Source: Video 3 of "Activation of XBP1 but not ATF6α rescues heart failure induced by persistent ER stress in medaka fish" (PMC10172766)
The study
The authors knock out AXER, a gene encoding an ATP/ADP exchanger in the ER membrane, in medaka fish to impose ER stress from fertilization. They examine how the embryos develop and test whether constitutively active forms of the transcription factors XBP1 or ATF6α change the outcome.

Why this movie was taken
It belongs to a series of ten recordings of the caudal vein above the yolk, one per day from 5 to 9 days post-fertilization (dpf), in AXER +/+ and AXER −/− medaka. By its place in the series, this is an AXER +/+ animal (the wild-type control) at 7 dpf, around the age of hatching. It is a single-panel colour view under a stereomicroscope, with no fluorescent marker described; the paper follows flow through the movement of red blood cells. Scale bar 75 µm. The methods give 10 s recordings for the caudal vein, but the frame interval of this file is not stated and no clock is printed.

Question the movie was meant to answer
What is the blood flow in the caudal vein like in an AXER +/+ medaka at this age, for comparison with AXER −/− animals?

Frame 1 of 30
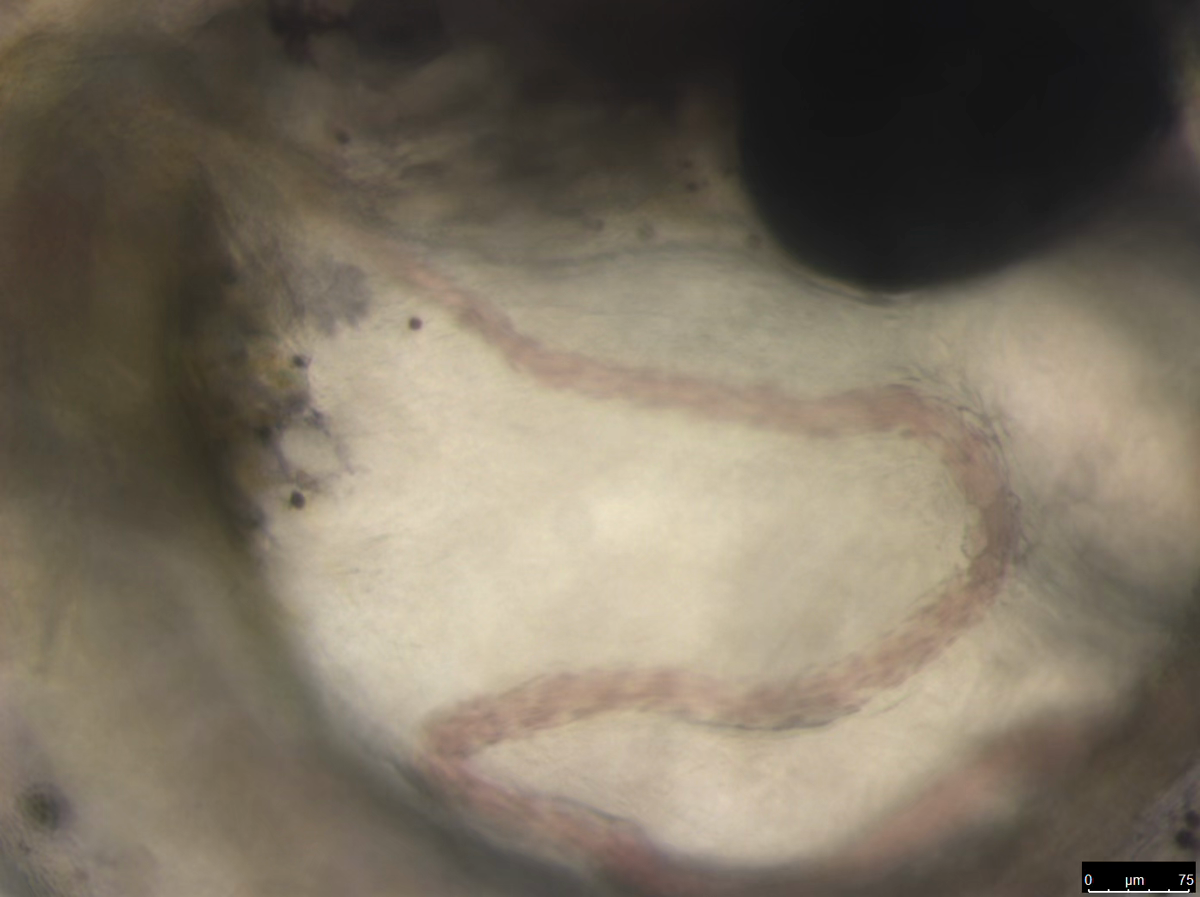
The vessel is a wide vein looping over the yolk, which the authors call the caudal vein. In medaka embryos, blood returning from the tail crosses the yolk to the heart, whose beat drives the circuit. The contrast comes from the cargo: nucleated erythrocytes absorb light through their haemoglobin, while the plasma and thin endothelial wall are almost transparent, so the cells act as natural flow tracers. The large, dark, round body beside the yolk is probably a pigmented eye, and the scattered dark cells at the yolk margin are probably melanophores.

AXER imports ATP into the ER, where chaperones such as BiP need it to fold proteins. Losing it should burden secretory tissues and might indirectly impair heart, vessels or blood. This wild-type animal supplies the baseline.

Here the vein is open and well stocked: erythrocytes fill it around its bends, roughly 35 µm across by the scale bar, with no visible gap, clot or pooled blood outside the wall. Along the lower limb the cells form streaks parallel to the wall, as expected if they moved during the exposure, although aligned, elongated erythrocytes could look similar. A packed vessel alone does not prove flow; direction, speed and pulsatility need later frames.

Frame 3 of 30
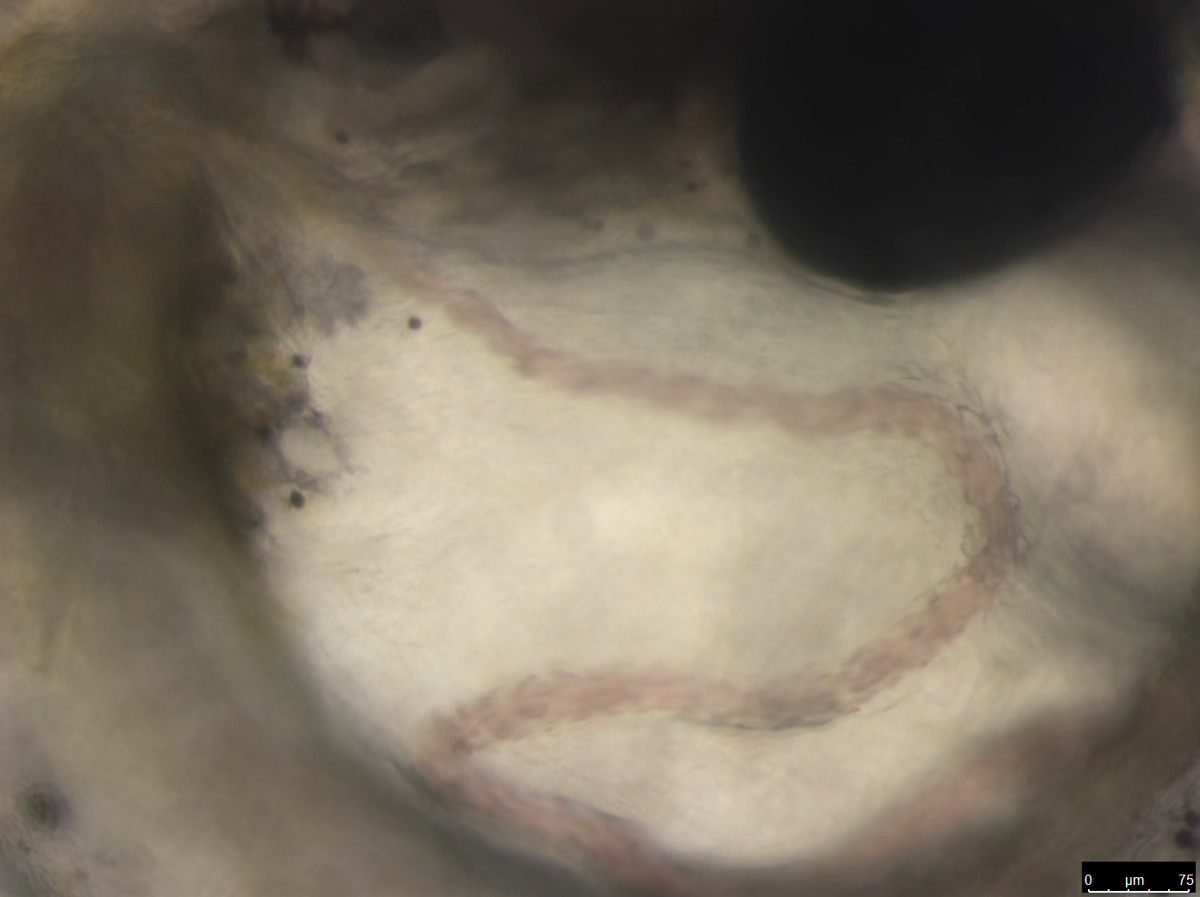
The blood is flowing, and in one direction. Clusters of erythrocytes that enter the upper limb beside the embryo's body move along it, around the wide bend, down the lower limb, and through the sharp turn into the segment that folds back along the yolk margin. Their pattern shifts about 40-46 µm from one frame to the next, roughly one vessel width, while the vein's bends, the yolk and the melanophores stay in place. Flow away from the body fits venous blood setting out across the yolk toward the heart. If the 30 frames span the stated 10 s, this would be about 0.13 mm/s, but the interval is not given.

The column varies in packing. In the lower limb, just upstream of the shallow dip, the cells now form a narrower, ragged-edged band beside a paler strip. Since the wall line under the dip holds still, uneven cell supply explains this better than constriction.

Single erythrocytes are hard to follow because they are crowded and rearrange as they travel, but groups of them keep enough pattern to show where they go.

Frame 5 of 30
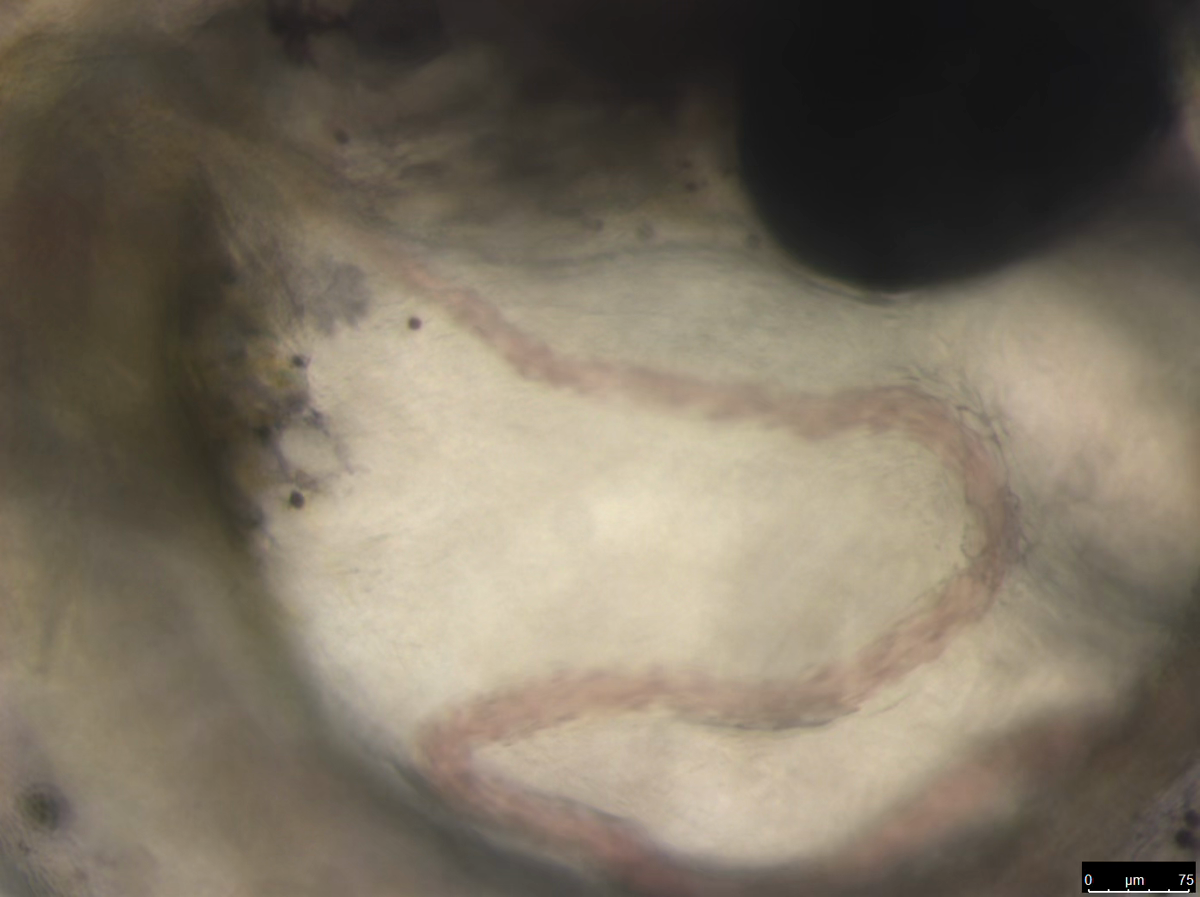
Erythrocytes keep streaming from the body-side limb toward the sharp turn, and they quicken. In the upper limb the cell pattern now advances about 60 µm per frame, against about 40 µm in the step just before. Over the same frames the grainy lower limb merges into smoother streaks along the vessel axis while the melanophores stay equally sharp. Faster cells smear more during one exposure, so quickening probably contributes, although denser overlap could also hide cell outlines. A heartbeat would modulate venous return in this way, but one change does not establish a rhythm.

The looser stretch upstream of the dip does not refill: its outer fringe carries even fewer cells than before, while the wall line under the dip stays put. Uneven cell supply therefore persists there for several frames, and the vessel has not visibly narrowed.

The frame interval is not stated. If these 30 frames span 10 s, they are about a third of a second apart, and each step would average over most of a heartbeat.

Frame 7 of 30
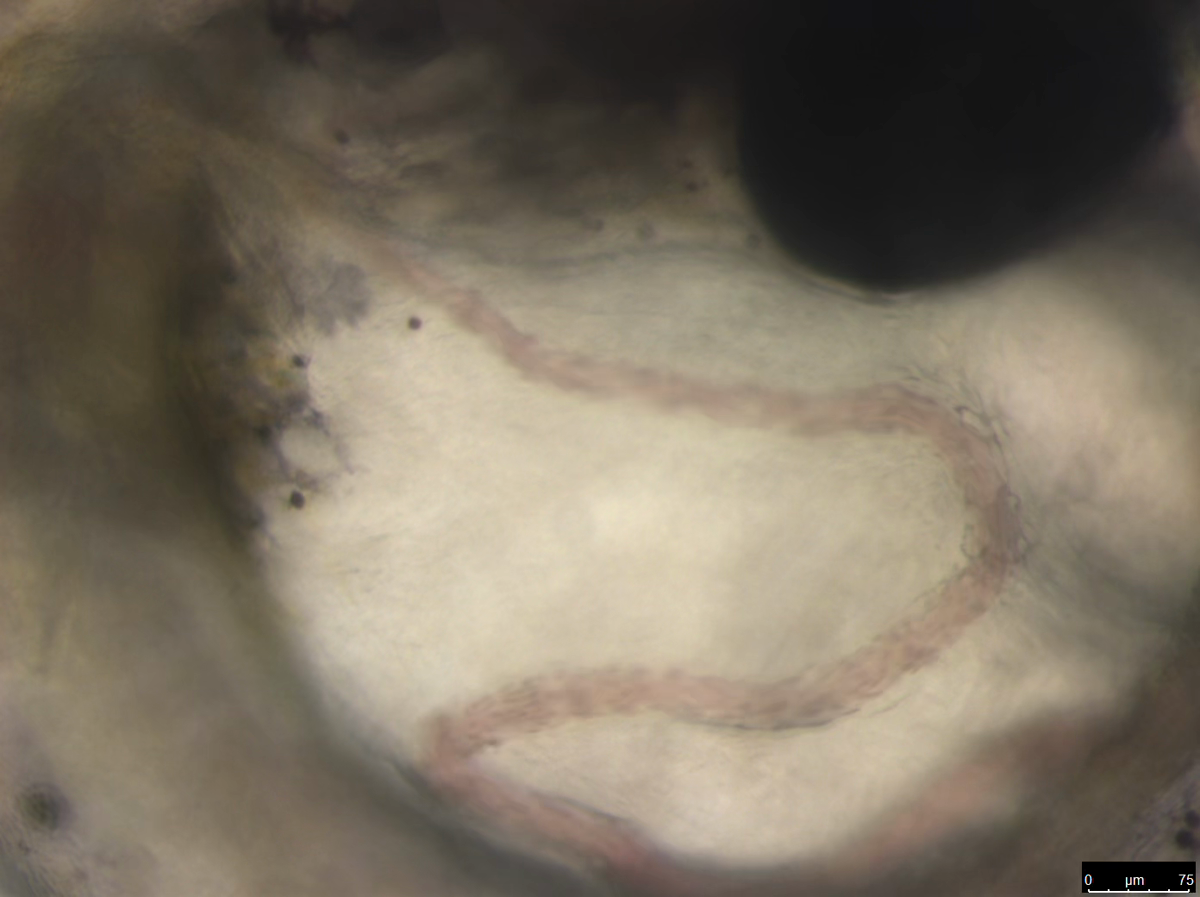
Erythrocytes keep moving through the whole loop without a stop, but the stream slackens. In the upper limb the advance per frame falls from about 60 µm to about 54 and then 45 µm, while the lower limb's smooth streaks break up again into short, separate cells, especially near the sharp turn. Smearing that comes with quickening and grain that returns with slowing fit venous flow modulated by the heartbeat, though two changes do not make a rhythm.

The upper limb stays smooth, and the bulge on its inner edge before the wide bend passes on downstream. So far its cells have travelled farther per frame than those in the lower limb, about 51 against 42 µm on average, through a slightly narrower column. One unbranched vein carrying the same volume through both limbs predicts this. Greater speed, and perhaps slightly softer focus, therefore explain the upper limb's smoother look.

Cells still fill the vein around every bend and its course is unchanged, so the shifting edges reflect passing cell clusters more than wall contraction.

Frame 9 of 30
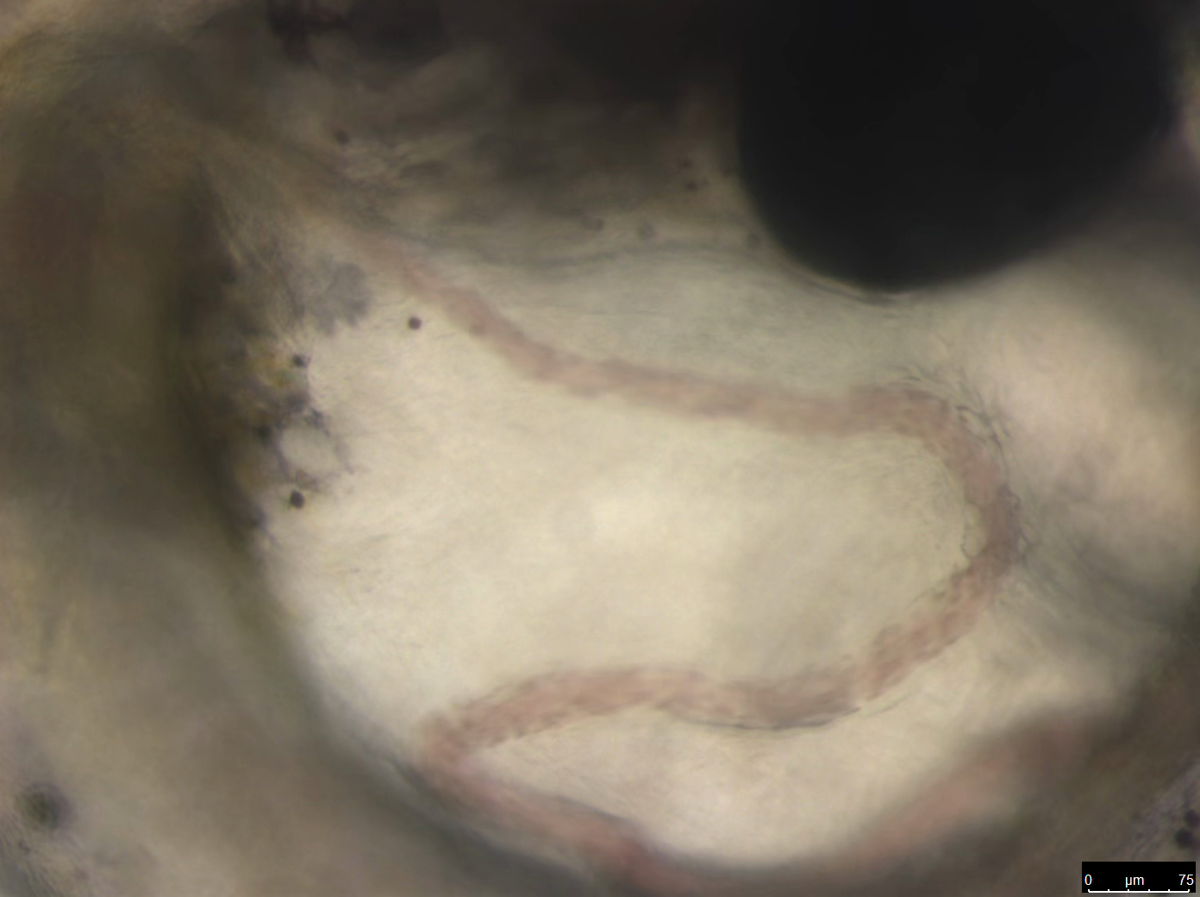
Erythrocytes keep flowing toward the sharp turn at about 50 µm per frame in the upper limb, but they do not fill the column evenly. At the upstream end of the dip the column breaks into ragged clumps, with a pale gap beside the tip of the wall line. The wall line under the dip holds its position, so the cells have rearranged within the lumen and the vein has not visibly constricted.

Farther upstream, the pale strip between the column and a faint outer line is wider than any change in the cell column: its outer part stays empty of erythrocytes while clusters pass beside it. It could be a cell-free layer of plasma, but it could equally be tissue between the vein and a separate fold, in which case the true wall lies at the column's edge. Only the ragged fringe, a few micrometres wide, clearly varies with cell supply.

No stalled clump appears in either limb. Uneven packing therefore looks compatible with normal, unobstructed wild-type flow.

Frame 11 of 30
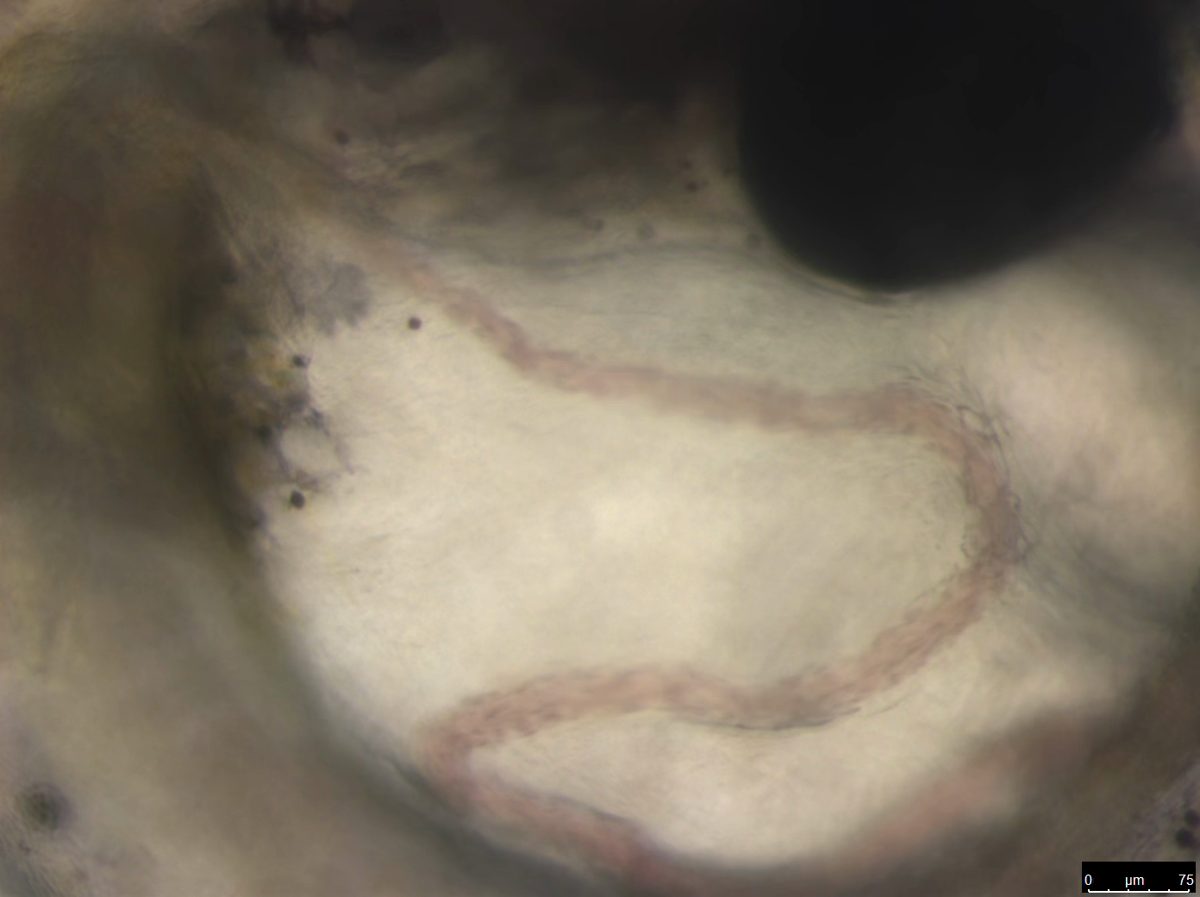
Erythrocytes keep streaming downstream through the open vein, and uneven packing shows in the upper limb too. Near its upstream end, where the vein emerges beside the embryo's body and curves, the column becomes ragged and kinked along its inner edge within one or two frames. Vessel-wall contraction would probably be slower, so a stretch of blood with fewer cells, or cells drawn to one side in the curve, is more likely. No wall line is visible there, so a change in calibre cannot be ruled out.

The stream also slackens again: the upper limb's advance falls from about 51 to about 39 µm per frame, the shortest since the slow step near the start. Slower travel lets irregularities show in a limb that is usually smooth, so its smoothness is not due to a fixed focus difference alone.

In the lower limb, the pale strip upstream of the dip persists while the cells next to it rearrange, as expected whether it is plasma along the wall or tissue outside it. Nothing stalls.

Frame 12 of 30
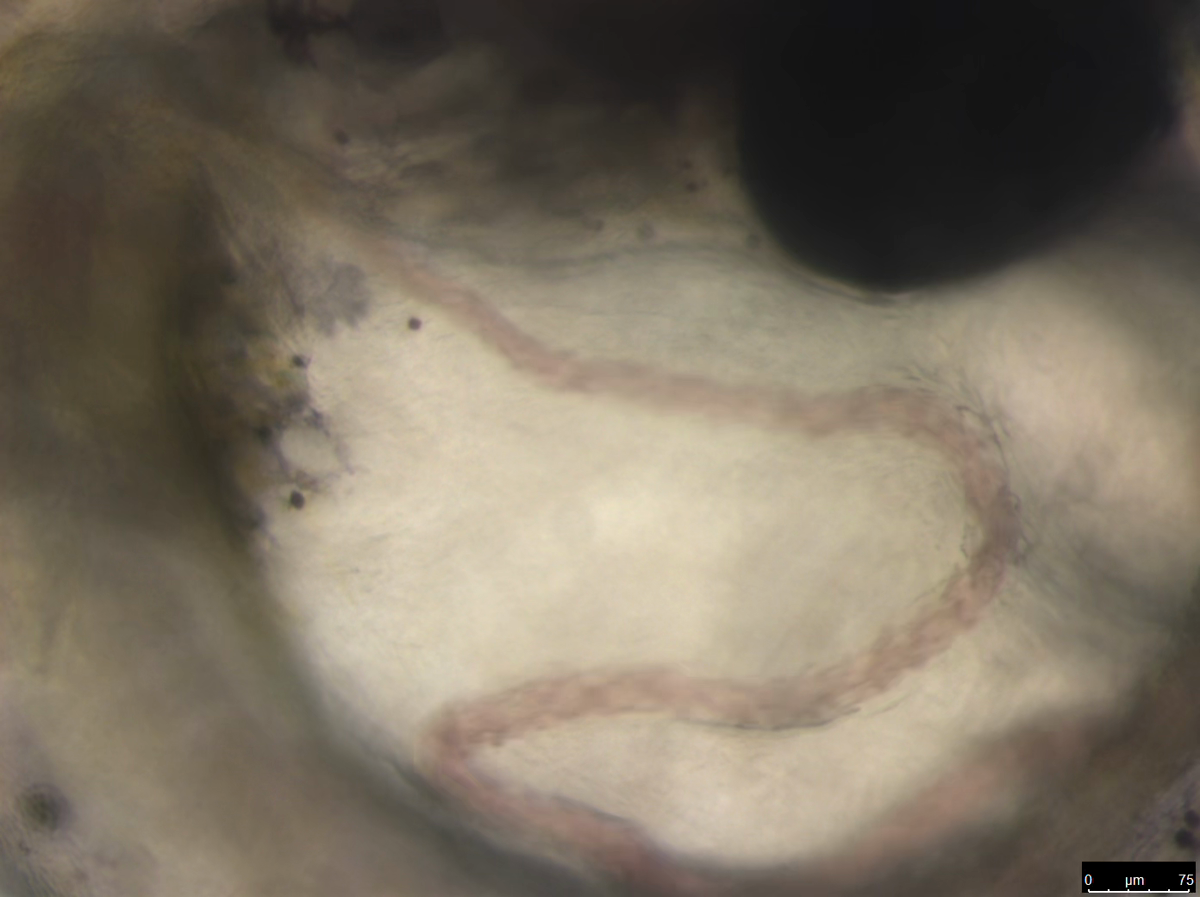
Erythrocytes keep moving through the open vein, and the ragged stretch at the upstream end of the upper limb has moved on: its crowded cells now lie about 50 µm farther along, and the column left behind is smooth-edged again. The cell pattern of the whole upper limb advanced by about the same distance, so a passing cluster explains the kink better than a change in calibre, although the wall there is still not visible. The stream has also picked up from about 39 to about 52 µm per frame, which would smear the remaining irregularities.

In the lower limb upstream of the dip, the column's inner edge is rougher, with small cell clusters projecting from it. The cells therefore rearrange on both sides of the stream, so simple hugging of the inner wall is not the whole explanation. Under the dip, the fine wall line stays in place and cells still reach close to it, so the vein has not visibly narrowed. Nothing stalls or pools.

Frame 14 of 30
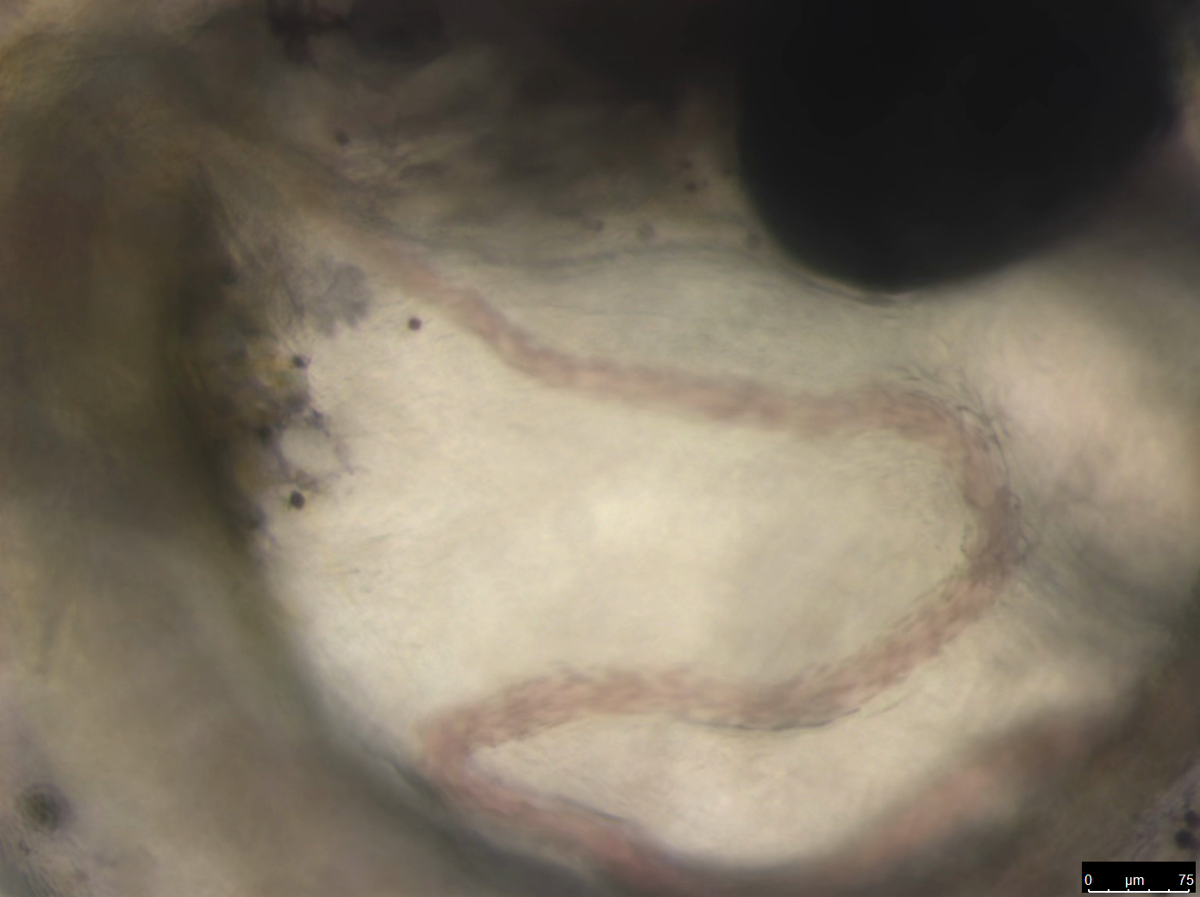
Erythrocytes are still streaming toward the sharp turn, and they slow: the upper limb's advance falls from about 58 to about 50 µm per frame. Between the dip and the sharp turn, the fairly smooth column breaks up over the same two frames into short, separately visible cells lying along the vessel axis. The wall line under the dip and the melanophores stay about equally sharp, so refocusing is an unlikely cause, though looser packing could also expose cell outlines. The stream has now passed through several fast and slow phases, with short steps recurring about every four frames, which fits the pulsatile return expected from a beating heart.

The cells' alignment has two likely sources: fish erythrocytes are oval and tend to line up with flow, and any travel during the exposure lengthens their image. Streak length therefore cannot be converted into speed; displacement between frames is the better guide.

Single cells now stand out along the ragged inner edge upstream of the dip. Nothing stalls.

